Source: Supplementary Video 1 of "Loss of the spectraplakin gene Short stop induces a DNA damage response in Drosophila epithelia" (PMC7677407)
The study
The authors deplete Shot, a large actin-microtubule crosslinking protein, by RNAi in Drosophila wing discs and in cultured S2 cells, and study cell stress responses and cell division.

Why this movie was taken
It is the control, with no RNAi, for live imaging of S2 cell division; companion movies show RNAi-treated cells. The cells stably express GFP:CID (green, marks centromeres) and mCherry:alpha-Tubulin (red, marks microtubules and the spindle). Single panel, widefield epifluorescence, three z-planes per time point. Filming begins just before nuclear envelope breakdown (NEBD). The methods give intervals of 30 s or 1 min; the frame count and printed clock suggest 30 s here. In the paper, times are relative to NEBD; the first frame has no printed time and the last reads 00:38:30 (apparently h:min:s). There are 90 frames. No scale bar is seen in the supplied frames.

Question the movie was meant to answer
How do the spindle and centromeres behave over time in an untreated cell, and what is the timing of its mitosis?

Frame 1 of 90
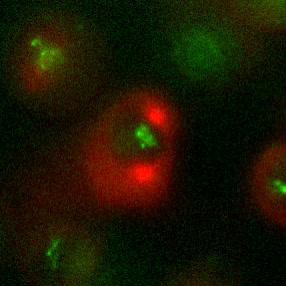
This S2 cell, a cultured line from Drosophila embryos, is in late prophase, with its two spindle poles built but its chromosomes still shut inside the nucleus. mCherry:alpha-Tubulin is concentrated in two compact foci on opposite sides of the nucleus, almost certainly duplicated centrosomes that have matured and are nucleating dense asters. Soluble tubulin fills the cytoplasm but reaches only about a third of that level in the nucleus, so the nuclear envelope remains a working barrier. If the last printed time counts from NEBD and frames are 30 s apart, breakdown is about 6 minutes away.

GFP:CID, the fly centromeric histone H3 variant, marks where kinetochores assemble. The centromeres sit in one tight clump toward one side of the nucleus. Centromere clustering is common in interphase fly cells, where CID resolves into only about four foci (PMC3448598), so this cell has probably not yet dispersed its chromosomes. A neighbour with a similar clump seems to have tubulin masses on both sides of it, so it may be in mitosis and is no guide to the interphase arrangement.

Normally, once the envelope opens, microtubules capture kinetochores, motors and microtubule dynamics align the chromosomes, and the spindle assembly checkpoint delays anaphase until attachments are complete. Sister centromeres then separate and cytokinesis follows. With Shot present, this cell sets the reference for spindle shape, centromere alignment and mitotic timing against which Shot-depleted cells can be judged.

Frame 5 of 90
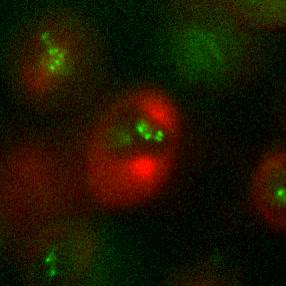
The cell is still in prophase, and its centromere clump is loosening while the nuclear envelope holds. The GFP:CID clump has resolved into several separate foci strung beneath one aster, with one small group now apart from the rest. Condensation probably drives this, as compacting chromosomes pull away from one another and from the clustered interphase arrangement. Centromeres in neighbouring cells also look more distinct, so a focus change may exaggerate the effect.

Soluble tubulin stays at under half its cytoplasmic level in the nucleus, so spindle microtubules probably have little access to kinetochores yet. The fainter GFP:CID patch beside the foci sharpens into a distinct focus one frame earlier and then blurs again, so it probably holds centromeres just out of focus, although nucleolar or unincorporated protein could add to it.

The two asters stay on opposite sides of the nucleus. One has broadened along the nuclear surface, consistent with growing microtubules hugging the envelope. The gap between them dips by about an eighth and then mostly recovers, so the poles are shifting slightly rather than closing in. The cell outline has become smoother and more oval, perhaps early mitotic rounding.

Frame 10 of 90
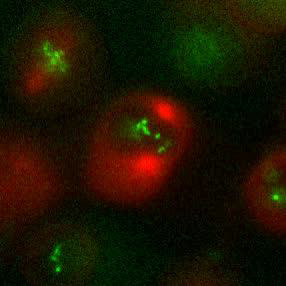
The cell is still in prophase, but its centromeres are now dispersing through the nucleus. The short GFP:CID cluster has opened into a chain, and by frame 8 its far end has moved away from the upper aster; one small group now lies close to the lower aster. Continuing condensation is probably resolving the chromosomes into separate bodies, although microtubules or dynein pushing and pulling on the envelope from outside could also shift them. The foci look finer, partly perhaps because of focus.

Soluble tubulin stays low around the centromeres, so direct spindle capture is unlikely yet. By the inferred clock, breakdown is about 1.5 minutes away.

The two asters keep nearly the same spacing and remain off-centre, so the poles are in place before the spindle forms. The upper aster is compact again, so its earlier broadening is weak evidence for microtubule growth along the envelope. The faint GFP:CID patch now merges with the chain, making out-of-focus centromeres a likelier contributor.

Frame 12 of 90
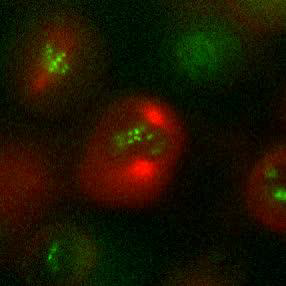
The nuclear barrier is probably starting to fail, putting this cell at the prophase–prometaphase transition. By frame 12 the contrast between the tubulin-poor nucleus and the cytoplasm has softened, with faint mCherry:alpha-Tubulin haze around the centromeres, as expected if soluble tubulin is leaking in. The inferred clock puts breakdown about 30 s away, so the timing fits, but a change of focus could also add haze. In other fly cells, nuclear pores disassemble and the envelope first becomes leaky near the centrosomes, while membrane remnants persist around the spindle.

The centromere chain has resolved into separate, closely spaced GFP:CID foci, and the main group now lies more nearly midway between the asters. The group near the lower aster has dimmed, probably by leaving focus. No microtubule bundles are visible reaching the foci, so chromosome condensation and nuclear movement explain the rearrangement better than kinetochore capture. The asters keep their spacing as the whole cell shifts slightly.

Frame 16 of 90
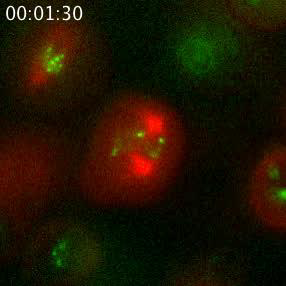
The cell has entered prometaphase, and microtubules probably now have access to its chromosomes. The printed clock starts at frame 13, one frame after the suspected leak. mCherry:alpha-Tubulin in the former nuclear space is then already about nine tenths as bright as in the cytoplasm and equals it by 1 minute. An entry this abrupt, mostly within about a minute, supports envelope breakdown rather than a change of focus.

The centromeres scatter faster than they did in prophase. The chain breaks into separate GFP:CID groups, some swinging to either side of the pole-to-pole axis and one staying near the upper aster. At 1 minute that group appears briefly as a streak, either a centromere moving fast during exposure or several lined up. First microtubule contacts and dynein-driven movement could explain this, but no kinetochore fibres are resolved, and some foci have left focus.

The asters move closer by roughly a fifth, and the lower one extends a short projection into the nuclear region. The poles may be drawn in by inward-acting motors such as the kinesin-14 Ncd once the nucleus no longer props them apart, although tilt of the axis could also shorten the spacing.

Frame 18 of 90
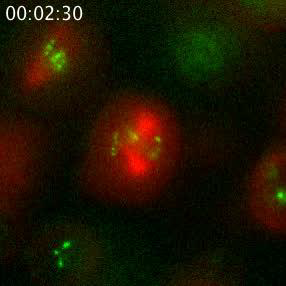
The cell is in early prometaphase, and its two asters are beginning to merge into a bipolar spindle. mCherry:alpha-Tubulin broadens at both poles, and the lower mass extends toward the upper one until only a narrow, dimmer gap remains by 2.5 minutes. The pole centres approach only slightly, so most of the gap is probably filled by new microtubules growing inward from the centrosomes, possibly joined by microtubules nucleated near chromatin or by augmin branching.

The centromeres have not congressed. GFP:CID groups lie on both sides of the forming spindle, with another close to the upper pole. The outermost group stretches into a row roughly parallel to the spindle axis, perhaps because microtubules are starting to pull its chromosomes poleward, though chromosome rotation or focus could also do this. No kinetochore fibres are resolved, so attachment remains a guess.

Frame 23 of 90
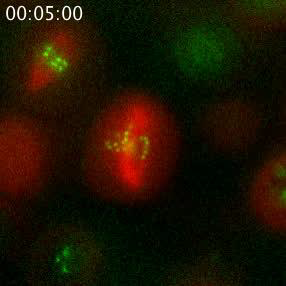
The cell has built a continuous bipolar spindle and begun congression, though it is still in prometaphase. mCherry:alpha-Tubulin bridges the gap between the asters by about 3.5 minutes, and the whole spindle lengthens by roughly a fifth over the interval, tapering most clearly at the lower pole. This reverses the earlier approach of the poles. Outward sliding of antiparallel microtubules by the kinesin-5 Klp61F, together with microtubule growth, is a likely cause, but levelling of a tilted axis would look similar.

The outermost GFP:CID row swings from parallel to the spindle to nearly crosswise and draws inward, which weakens my earlier suggestion of a poleward pull. The group near the upper pole strings out along that half-spindle by 4.5 minutes, then mostly gathers nearer the equator. These axis-aligned movements suggest that kinetochores are engaging microtubules, perhaps with kinesins helping carry chromosomes equatorward. The group on the other side moves closer but remains lengthwise, so alignment is incomplete and the checkpoint is probably still active.

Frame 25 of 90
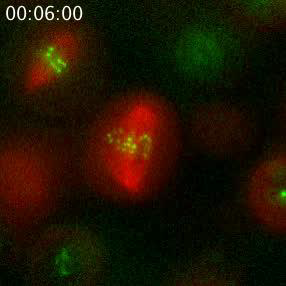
The cell is gathering its centromeres into a rough metaphase plate while its spindle fills out, but at 6 minutes it is still in prometaphase. The GFP:CID foci that trailed into the upper half-spindle drop toward the equator by 5.5 minutes, then join a broken band running nearly crosswise to the slightly tilted spindle. Growing kinetochore attachments to both poles, helped by chromosome-arm kinesins, probably drive this congression. The group on the far side still spreads lengthwise, so some chromosomes may not yet be correctly attached, and checkpoint signalling probably continues.

mCherry:alpha-Tubulin now fills broader half-spindles, especially the lower one, while the poles stay about the same distance apart. The spindle is therefore thickening rather than elongating, probably as kinetochore fibres bundle and augmin-dependent branching adds microtubules, though a change of focus could add apparent width. Tubulin is dimmer among the equatorial centromeres, perhaps because the chromosomes occupy that space.

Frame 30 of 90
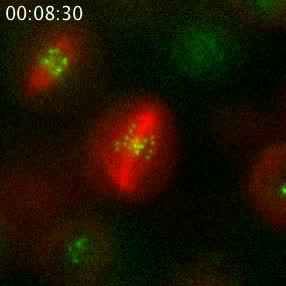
The cell stays in prometaphase and keeps working on its metaphase plate, but by 8.5 minutes congression is still incomplete. Most GFP:CID foci sit in a somewhat narrower cluster between the half-spindles. By 7 minutes, though, a few foci reappear on the upper-pole side and stay there, while others on the far side remain spread lengthwise. These chromosomes may be oscillating or correcting faulty attachments through Aurora B, although changing focus could expose different centromeres. With no sister separation visible, the checkpoint is probably still holding off anaphase.

mCherry:alpha-Tubulin condenses into brighter, narrower half-spindles with almost no change in length, consistent with microtubules bundling into kinetochore fibres. This weakens my earlier reading of lasting spindle thickening, since focus may have supplied some of that width. The spindle tilts about 10 degrees, mainly between 6.5 and 7 minutes, and the centromere cluster stays between its poles. Cortical dynein pulling on astral microtubules could turn it, but slight rotation of the loosely attached cell is also possible.

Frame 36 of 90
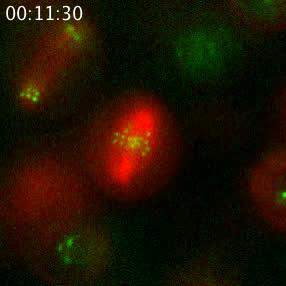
The cell stays at the threshold of metaphase through 11.5 minutes, and its sister centromeres have not separated. The GFP:CID foci form a band across the spindle, slightly tighter along the spindle axis than before, but some outer foci still lie toward the upper pole. Their number and spread flicker, notably at 10 minutes, so changing focus makes individual movements unreliable. mCherry:alpha-Tubulin stays dense in both half-spindles and spindle tilt holds; any shortening is slight. Unsatisfied attachments probably still restrain APC/C, though full attachment cannot be excluded.

The mitotic neighbour, confirmed as such, enters anaphase between 9.5 and 10 minutes on this clock. Its centromeres split together into two groups, as expected once separase cleaves cohesin. By 11.5 minutes they lie slightly farther apart than its spindle's earlier length, so poleward movement alone cannot account for it; the spindle must also have elongated, probably by interpolar microtubule sliding. Tubulin dims but remains between the groups. Anaphase in one cell but not the other fits checkpoint control within each cell.

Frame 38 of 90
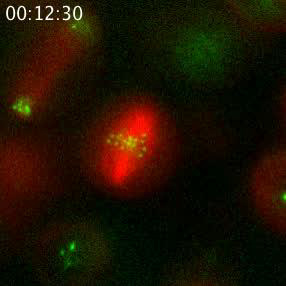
The cell now has a nearly complete metaphase plate, but its sister centromeres still hold together at 12.5 minutes. GFP:CID foci that sat toward the upper pole have joined the band by 12 minutes and stay there, so the plate loses its tail on that side. Balanced pulling from both poles probably holds them there, although focus could hide stragglers. The angle between plate and spindle does not clearly change. One end of the band still spreads lengthwise, so a few attachments may yet be unsettled and the checkpoint still active. Spindle length barely changes, as expected while cohesin resists the pull.

The neighbour is in rapid anaphase B. Its centromere groups move about a third farther apart in one minute and grow more compact at the near end, with mCherry:alpha-Tubulin still spanning the gap. This strengthens the case for spindle elongation, probably by Klp61F sliding interpolar microtubules as depolymerization at the poles slows. No cleavage furrow is visible yet.

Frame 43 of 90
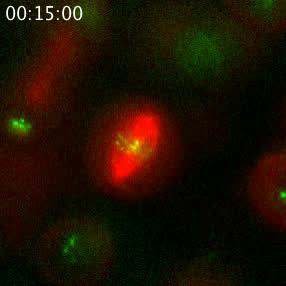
The cell keeps its chromosomes bi-oriented near the equator through 15 minutes and still shows no sister separation. The GFP:CID foci remain one band between two dense half-spindles, and their sharpness varies with focus, so I cannot tell whether the last outlying attachments have settled. Spindle length hardly changes, consistent with kinetochore pulling still resisted by cohesin. The checkpoint may remain active, or be satisfied with cyclin B and securin not yet sufficiently degraded; no checkpoint marker distinguishes these.

The neighbour is finishing anaphase B and reorganising its microtubules. Its centromere groups end about a third farther apart, but the nearer one moves mostly before 14 minutes and then slows. mCherry:alpha-Tubulin draws back from that group and narrows into a bundle between the two sets, probably as kinetochore and polar microtubules disassemble while Feo (the fly PRC1) and centralspindlin bundle the central spindle. A constricting furrow could also squeeze this bundle, but the cell edge is too faint to show one.

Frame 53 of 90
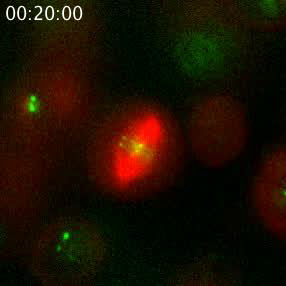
The cell is holding a metaphase spindle at 20 minutes, and its sister chromatids are still joined. GFP:CID stays in a band across the spindle, with its outer end now slightly tighter along the axis, and at 19 minutes part of it resembles two close parallel rows. These could be sister centromeres pulled in opposite directions while cohesin holds them, but the rows do not move steadily apart, so this is not anaphase. Spindle length and tilt barely change, although tubulin probably keeps turning over by poleward flux, as in other S2 spindles. The cell may still be waiting for its last attachments or for cyclin B and securin to be degraded.

The neighbour is leaving anaphase. Its near centromere group turns, compacts and shifts back toward the former midzone, while mCherry:alpha-Tubulin shortens into a broad, fading patch. Microtubule disassembly and daughter-cell rounding could explain this, as could rolling out of focus. The broadening weakens my suggestion of a furrow squeezing the bundle.

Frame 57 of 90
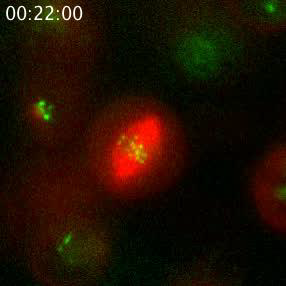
The cell is still holding metaphase at 22 minutes, with opposing spindle forces balanced and sister chromatids joined. Its GFP:CID band has resolved into finer foci, some perhaps bi-oriented sister pairs, but none move steadily toward a pole. The outer foci at one end persist in every frame, so they are real centromeres there, possibly with attachments still settling. Spindle length hardly changes. The half-spindles look slightly fuller around the plate, though focus could explain that. Either residual checkpoint signalling or unfinished cyclin B and securin degradation could account for the wait.

In the neighbour that divided, the near centromere group keeps shifting toward the former midzone and loosens into several foci by 21.5 minutes, perhaps as its daughter nucleus reorganises. The mCherry:alpha-Tubulin patch in the midzone disappears, while a separate small tubulin focus brightens on the poleward side of those centromeres, probably the daughter's centrosome with its aster. A separate rounded cell beside the metaphase cell also fades from view, probably by leaving focus, so the loss of midzone tubulin is weaker evidence for microtubule disassembly than I suggested.

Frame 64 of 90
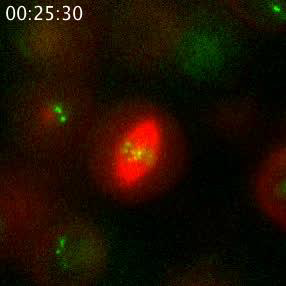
The cell is still in metaphase at 25.5 minutes, and its plate has tightened slightly. The outer GFP:CID foci that trailed at one end draw inward between about 23 and 24 minutes. The spindle turns by about 8 degrees, mostly between 22 and 23 minutes, and afterwards lies close to perpendicular to the band, so part of this squaring is rotation of the spindle rather than chromosome movement. The last loosely aligned chromosomes are probably settling between balanced bipolar pulls, although a focus change could also tighten the outline, and the band has looked this square for single frames before. Sister centromeres have not separated and the spindle is at most a twentieth shorter, so cohesin still holds. If these were the last unsettled attachments, checkpoint silencing could now follow, with cyclin B and securin degradation still to run; neither is measured here.

In a nearby cell, apparently the near daughter of the divided neighbour, several centromere foci gather into two bright ones from 23 minutes on. Interphase-like clustering could explain this, so the loosening I reported was brief. The tubulin focus beside them stays on their poleward side, as expected of this daughter's centrosome; it is not a remnant of the midzone bundle. From about 22.5 minutes a blurred GFP:CID patch with tubulin beside it, probably the far daughter, also comes into view.

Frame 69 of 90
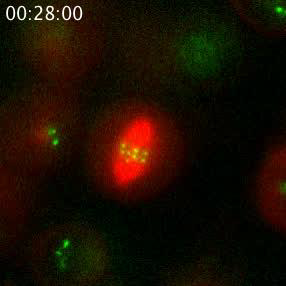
The cell is still in metaphase at 28 minutes, and its chromosomes now look bi-oriented across the whole plate. The GFP:CID foci sharpen at 27 and 28 minutes into small groups with members on both pole-facing sides, the clearest sign yet of sister centromeres pulled apart by opposing kinetochore fibres. The squared-up band also persists, which supports real alignment over a passing change of focus. The paired look blurs again at 27.5 minutes and the rows do not steadily separate, so cohesin still holds. Spindle length barely changes, and a slight turn carries the plate with it. With no stragglers visible, cyclin B and securin may already be falling, but a weak checkpoint signal from one kinetochore would look the same.

In the apparent daughter of the divided neighbour, the centromere foci and adjoining tubulin patch move together steadily. The nucleus is probably travelling with its centrosome, or the whole cell is shifting. The foci alternate between two and three, so the clustering I described is not settled.

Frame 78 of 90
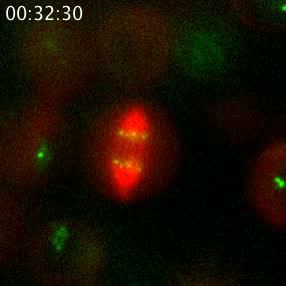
The cell has passed its checkpoint and entered anaphase, about 30 to 31 minutes after NEBD by the printed clock. At 30 minutes the GFP:CID foci still form one paired band. By 31 minutes they lie in two parallel rows, which then separate with increasing speed and nearly symmetrically, roughly tripling their spacing by 32.5 minutes. This synchronous split with no visible lagging centromere fits separase cutting cohesin once APC/C has destroyed securin, and it strengthens the earlier reading of bi-oriented sister pairs.

The spindle lengthens by roughly a sixth, first slightly and then clearly as the rows part, while each row also moves closer to its pole. The two movements contribute about equally to the separation. Anaphase A and anaphase B therefore start together here, as in most S2 cells filmed elsewhere (PMC3080273). Sliding by Klp61F, with reduced depolymerization at the poles, probably drives the elongation, and shortening kinetochore fibres the rest; blurred poles make the shares approximate. mCherry:alpha-Tubulin stays dense poleward of the centromeres but thins between them, where remaining interpolar microtubules probably lie. The spindle also turns about 15 degrees. No furrow is visible.

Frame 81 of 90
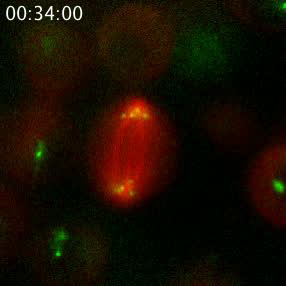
The cell is moving its sister chromatids almost to the poles, combining anaphase A with anaphase B. From 32.5 to 34 minutes the two GFP:CID groups move apart to about two and a half times their earlier separation, fastest around 33 to 33.5 minutes, while the spindle lengthens by only about a seventh. Centromere-to-pole distance falls by more than half, so poleward movement supplies roughly 70% of this gain and now outweighs elongation. Kinetochore fibres are probably depolymerizing at their ends, where kinesin-13s Klp59C and Klp10A act in fly cells, although blurred poles make the shares approximate.

mCherry:alpha-Tubulin dims in the shrinking half-spindles and fills the space between the centromeres, resolving into faint lengthwise bundles by 34 minutes. These are probably interpolar microtubules being organised into a central spindle that will help position the furrow. The cell becomes slightly more elongated, with its poles close to the cortex, but shows no ingression yet.

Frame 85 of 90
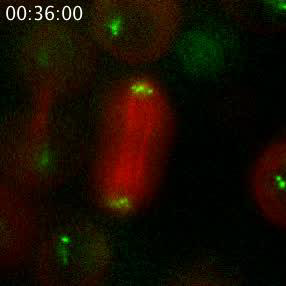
The cell has shifted mainly to anaphase B and is elongating as cytokinesis begins. From 34 to 36 minutes its two GFP:CID groups move apart by roughly half again, with the step per frame shrinking toward the end. The centromeres now lie almost at the spindle tips, leaving little room for anaphase A, so interpolar sliding probably supplies most of the gain. The foci that trailed in the lower group join one compact row by 34.5 minutes, so they were not lasting laggards.

mCherry:alpha-Tubulin fades poleward of the centromeres but stays dense between them as lengthwise bundles. Kinetochore and polar microtubules are probably disassembling while Feo and Klp61F bundle and slide interpolar ones. The cell becomes longer and straighter-sided, and its middle narrows by about a fifth. By 36 minutes the diffuse tubulin outlines a waist that is only just detectable, probably the first contraction of the equatorial cortex; in other fly cells in culture the furrow is already forming 4 to 5 minutes after anaphase onset (PMC1894651).

The daughters of the divided neighbour are now joined by a narrow strand of tubulin, probably the bridge left by a completed furrow. In another neighbour, a centromere clump comes into focus beside a tubulin-poor nucleus, which supports interphase clustering.

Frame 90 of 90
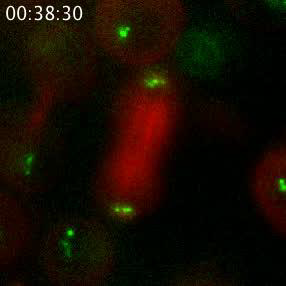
The cell is finishing anaphase B, clearing microtubules from its poles and starting to furrow. Its two GFP:CID rows move apart by about a seventh, nearly all by 37.5 minutes, then hold their spacing. Interpolar sliding has probably run its course, or the groups have reached the cortex.

From 37 minutes mCherry:alpha-Tubulin withdraws from both centromere rows and concentrates in a narrower body between them, as it did in the neighbour. Loss of polar and kinetochore microtubules, with Feo and centralspindlin stabilising the antiparallel overlap, would explain this. The cell's outline turns from barely waisted to shallowly concave on both sides, with a middle roughly a tenth to a sixth narrower than the shoulders and about a third narrower than at 34 minutes. This is early furrow ingression, probably by a Rho-driven actomyosin ring positioned by that overlap, although neither is labelled. The movie ends with the furrow still shallow. In the divided neighbour, the thin tubulin strand persists between the two rounded daughters. The main cell's centromeres stay as compact rows, with no visible sign yet of nuclear re-formation.

On this clock, the control took 30 to 31 minutes from NEBD to anaphase, much of it with a nearly aligned plate, then about 6 to 7 minutes to full separation. One cell gives a reference, not a range.

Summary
An S2 cell divides by building a bipolar microtubule spindle, attaching sister centromeres to opposite poles, and holding the sisters together until all are ready. In prophase, two mCherry:alpha-Tubulin asters flanked a nucleus that excluded soluble tubulin, while clustered GFP:CID foci dispersed. Tubulin entered the nucleus mostly within about a minute around 0 min, indicating envelope breakdown. The asters drew closer, then joined into a spindle by about 3.5 min that lengthened as centromeres moved toward the equator. A rough plate formed by 6 min, was nearly complete by 12.5 min and tightened slightly at about 24 min. Paired foci at 27 to 28 min suggested sisters under opposing tension.

Sisters separated synchronously at 30 to 31 min. Spindle elongation and poleward movement contributed about equally at first, poleward movement dominated between 32.5 and 34 min, then elongation dominated. Centromere separation levelled off near 37.5 min while tubulin left the poles and concentrated between the two sets. The cell's middle narrowed from about 34.5 min, and a shallow furrow was forming from about 36 min. Motors, cohesin, the checkpoint, APC/C and the contractile ring probably drove these steps, but none was imaged.

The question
The movie answers this mostly, for one cell. Envelope breakdown falls near frames 12 to 13, a continuous spindle by about frame 20, a nearly complete plate at frame 38, and anaphase at frames 73 to 75. NEBD to anaphase therefore took 30 to 31 min, and centromeres neared full separation 6 to 7 min later. Centromeres went from scattered (frame 18) to aligned (frames 38 and 64) to two compact rows (frame 90), with no lasting laggards. Furrowing starts at about frames 85 to 86.

Focus changes and saturated poles obscure individual attachments and exact pole positions. Only the start of cytokinesis is seen in this cell; the divided neighbour's daughters end joined by a thin tubulin strand. One cell cannot show normal variation or any effect of Shot.

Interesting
First, the cell waited about 18 min with a nearly complete plate. A long wait is usual for this line: the steady spindle stage before anaphase B averaged about 35 min in another study, which also found S2 cells very light-sensitive (PMC3080273). A few late attachments may have kept the checkpoint on, or cyclin B and securin degradation may have been slow. Imaging Mad2 or BubR1 with cyclin B would separate these, and lower light exposure would test phototoxicity.

Second, the final centromere separation is about 1.8 times the metaphase spindle length, so extensive elongation is well supported, and its share relative to poleward movement varied, from about half to under a third and then to most of the gain. That could mean sliding and depolymerization are regulated separately. I am moderately sure. Pole markers and photobleached tubulin marks would measure each.

Third, the furrow becomes detectable 5 to 6 min after anaphase onset, just before tubulin clears from the centromere rows, and its middle is only a tenth to a sixth narrower than the shoulders when filming stops. Ingression therefore overlaps the end of anaphase B, so the shrinking equator might also help lengthen the cell. I am unsure, because the edge is seen only through diffuse tubulin. Longer filming with a membrane or myosin marker would tell.

